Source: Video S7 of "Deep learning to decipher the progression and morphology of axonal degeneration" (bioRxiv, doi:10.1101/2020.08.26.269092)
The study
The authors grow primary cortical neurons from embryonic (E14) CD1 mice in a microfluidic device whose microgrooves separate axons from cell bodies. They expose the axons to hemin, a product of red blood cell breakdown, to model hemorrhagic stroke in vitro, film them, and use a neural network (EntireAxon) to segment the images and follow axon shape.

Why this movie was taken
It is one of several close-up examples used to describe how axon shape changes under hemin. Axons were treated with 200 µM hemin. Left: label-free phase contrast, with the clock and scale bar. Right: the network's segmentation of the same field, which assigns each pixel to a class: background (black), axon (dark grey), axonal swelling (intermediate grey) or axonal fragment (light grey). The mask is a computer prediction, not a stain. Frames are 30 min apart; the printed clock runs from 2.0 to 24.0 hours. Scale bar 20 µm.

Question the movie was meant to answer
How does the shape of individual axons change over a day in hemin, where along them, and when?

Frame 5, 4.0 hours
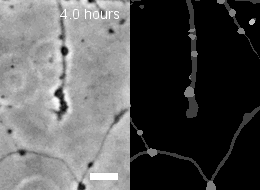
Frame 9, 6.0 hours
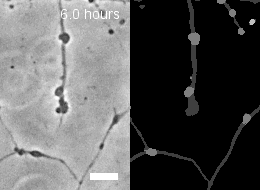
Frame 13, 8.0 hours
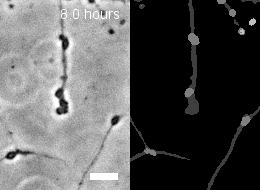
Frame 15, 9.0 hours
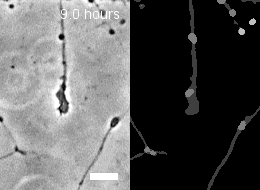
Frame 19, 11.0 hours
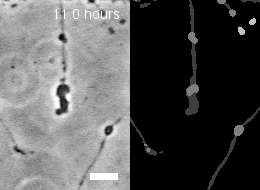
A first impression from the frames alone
A travelling swelling may empty the shaft it crosses, so that its passage comes before local failure. Seen: the released bulb runs from the knob to the ending between 8 and 9 h, and the same stretch of shaft becomes a faint beaded thread by about 10-11 h. On the left branch, the spindle leaves the branch point at 5.5 h, crosses the branch by 6 h, and that link is severed by 6.5 h. Earlier, the central shaft had already thinned on the growth cone side of the forming bulb. Inference: a moving swelling may collect axoplasm and loosened cytoskeleton and leave an empty membrane tube, so the swelling would help cause breakage instead of only marking damage. Counterexample in the same field: the short stretch crossed by the right-hand spindle stays as a thread, while the shaft ahead of it beads. Progressive decay causing both events is the main alternative. The notes describe the events but do not link them.

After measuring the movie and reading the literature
Moving axon swellings sometimes leave thin threads behind
One large bulb in one dying nerve-fibre bundle left thinner fibre behind it as it slid past, but in the movie that prompted the idea most crossed fibre did not thin at passage, so retraction or general decay remains the better explanation.

The question is whether a swelling that travels along a hemin-treated axon empties the shaft it crosses and so helps to break it. The decisive test, a label showing whether the axon is continuous through the bulb, cannot be made on 30-min phase-contrast movies. The test that could be made, crossed against uncrossed shaft, finds no general effect and one clear example.

In Video S7 the order of events is real. The central bulb is released at 8-9 h and the shaft later becomes a faint beaded thread. The junction bulb has moved onto the left branch by 5.5 h, and the link behind it is gone at 6.5 h. Emptying is not shown. Central rows 56-62 fall to 0.86 and then 0.62, while uncrossed shaft just above the knob falls to 0.90 and 0.67. The distal link is still 109 at 6.0 h, against 88-99 earlier, and then 19. The left stub keeps its original darkness for two frames after passage and then vanishes. Some readings go the other way: rows 43-49, beside the knob's halo, and the left mid-branch do drop after passage, and the axon's top rows do not fall until 12-13 h.

In Video S8 the pooled ratio is 0.98 (56 non-independent bin events), although two stretches thin after passages while one uncrossed stretch holds. In vehicle (S1), two beads leave about the same small decline as uncrossed shaft and the neurite survives.

Video S4 gives the one positive: one bulb in one bundle, 1 of 5 other movies opened. Stretches crossed in turn fall to 0.43, 0.55, 0.31, 0.70 and 0.51. Shaft ahead stays at 0.95-1.14 for the first three passages, and far shaft is 0.81-0.85 for the last two. With uniform windows 5 of 6 bins agree and one does not (0.83 against 0.75). The late stretch had already declined to 0.78 before crossing. The thick-thin boundary waits when the bulb waits. Knobs survive the passage and two threads diverge in the trail, so the simplest reading is one process retracting within a bundle. That is inference; emptying of a single axon is not excluded.

The authors already describe retraction and transport degeneration, and Fig. 6 shows the S7 and S8 fields without this analysis. Rupture of spheroids is a known way for swellings to promote degeneration. What remains new is one timed example. If a single labelled axon stays continuous through such a bulb, emptying is right; if it ends there, it is retraction.

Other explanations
1. Swelling empties the shaft (as proposed). For: S4 time-locking with flat shaft ahead at the first three passages; S7 rows 43-49 and left s 32-44; parts of S8. Against: S7 central rows, distal link and left stub show no step; S8 median 0.98; one S4 bin shows none; in S4's upper-left loop the upper limb fades before its bulb moves (by eye). About 25% for S4, 10% as a general cause of breakage.

2. Progressive decay, no causal link. For: S7 uncrossed rows 20-27 fall in parallel with crossed rows; S4 shaft ahead had declined to 0.78 before the late passages. Against: S7 top rows 2-9 do not fall until 12-13 h; the early staggered S4 front. About 65% for the S7 central shaft, 15% for S4.

3. Reverse order: tension or detachment frees the bulb, then the link snaps. For: the S7 link vanishes in one 30-min interval without earlier thinning. Against: nothing measures tension. About 30% for the S7 left link.

4. Artefact (halo, focus, path offset). Halo biases readings beside a bulb. It is unlikely for S4, where thinning lasts hours after the bulb leaves: about 5%.

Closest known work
Nearest opened: the source paper and its published version PMC8534012 (passages). Same: moving swellings and retraction precede fragmentation in hemin; its introduction also states that axons retract with a bulb and can shed remnants (axosomes; Bishop 2004, cited there, not opened). What is left as new: only a measurement that, for one bulb in S4, local thinning is timed to passage.
PMC7508847 (passages opened): spheroids grow, rupture and release contents that promote degeneration. Same: causal role for swellings. Differs: not by travelling and thinning the shaft.
PMC11581001 (passages opened): spheroids shrink, break down or disappear uniformly; some move off the axon into Schwann cells. No passage-linked thinning in what I read.
PMC4805541 (passages opened): actin waves in healthy young neurites, with increased volume in and behind the wave. Opposite sign.
PMC549193: abstract opening only, progressive nature of Wallerian degeneration.
Six searches were made; they were not exhaustive, and no hit stated that a travelling swelling thins the shaft behind it.

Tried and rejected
Row-wise darkness was sensitive to lateral offset and halo; replaced by path-straightened kymographs. Bright-core tracking of the S4 bulb failed; replaced by a local disturbance measure with one outlier at 9.0 h dropped by hand. Windows in a check were chosen by hand after seeing the track; the a check windows are uniform and give 5 of 6 bins. For the last two S4 bins the 84-102 control is itself crossed, so only the far shaft was used. The network mask was not used for thickness. Pooled S7 and S8 events gave no general effect.

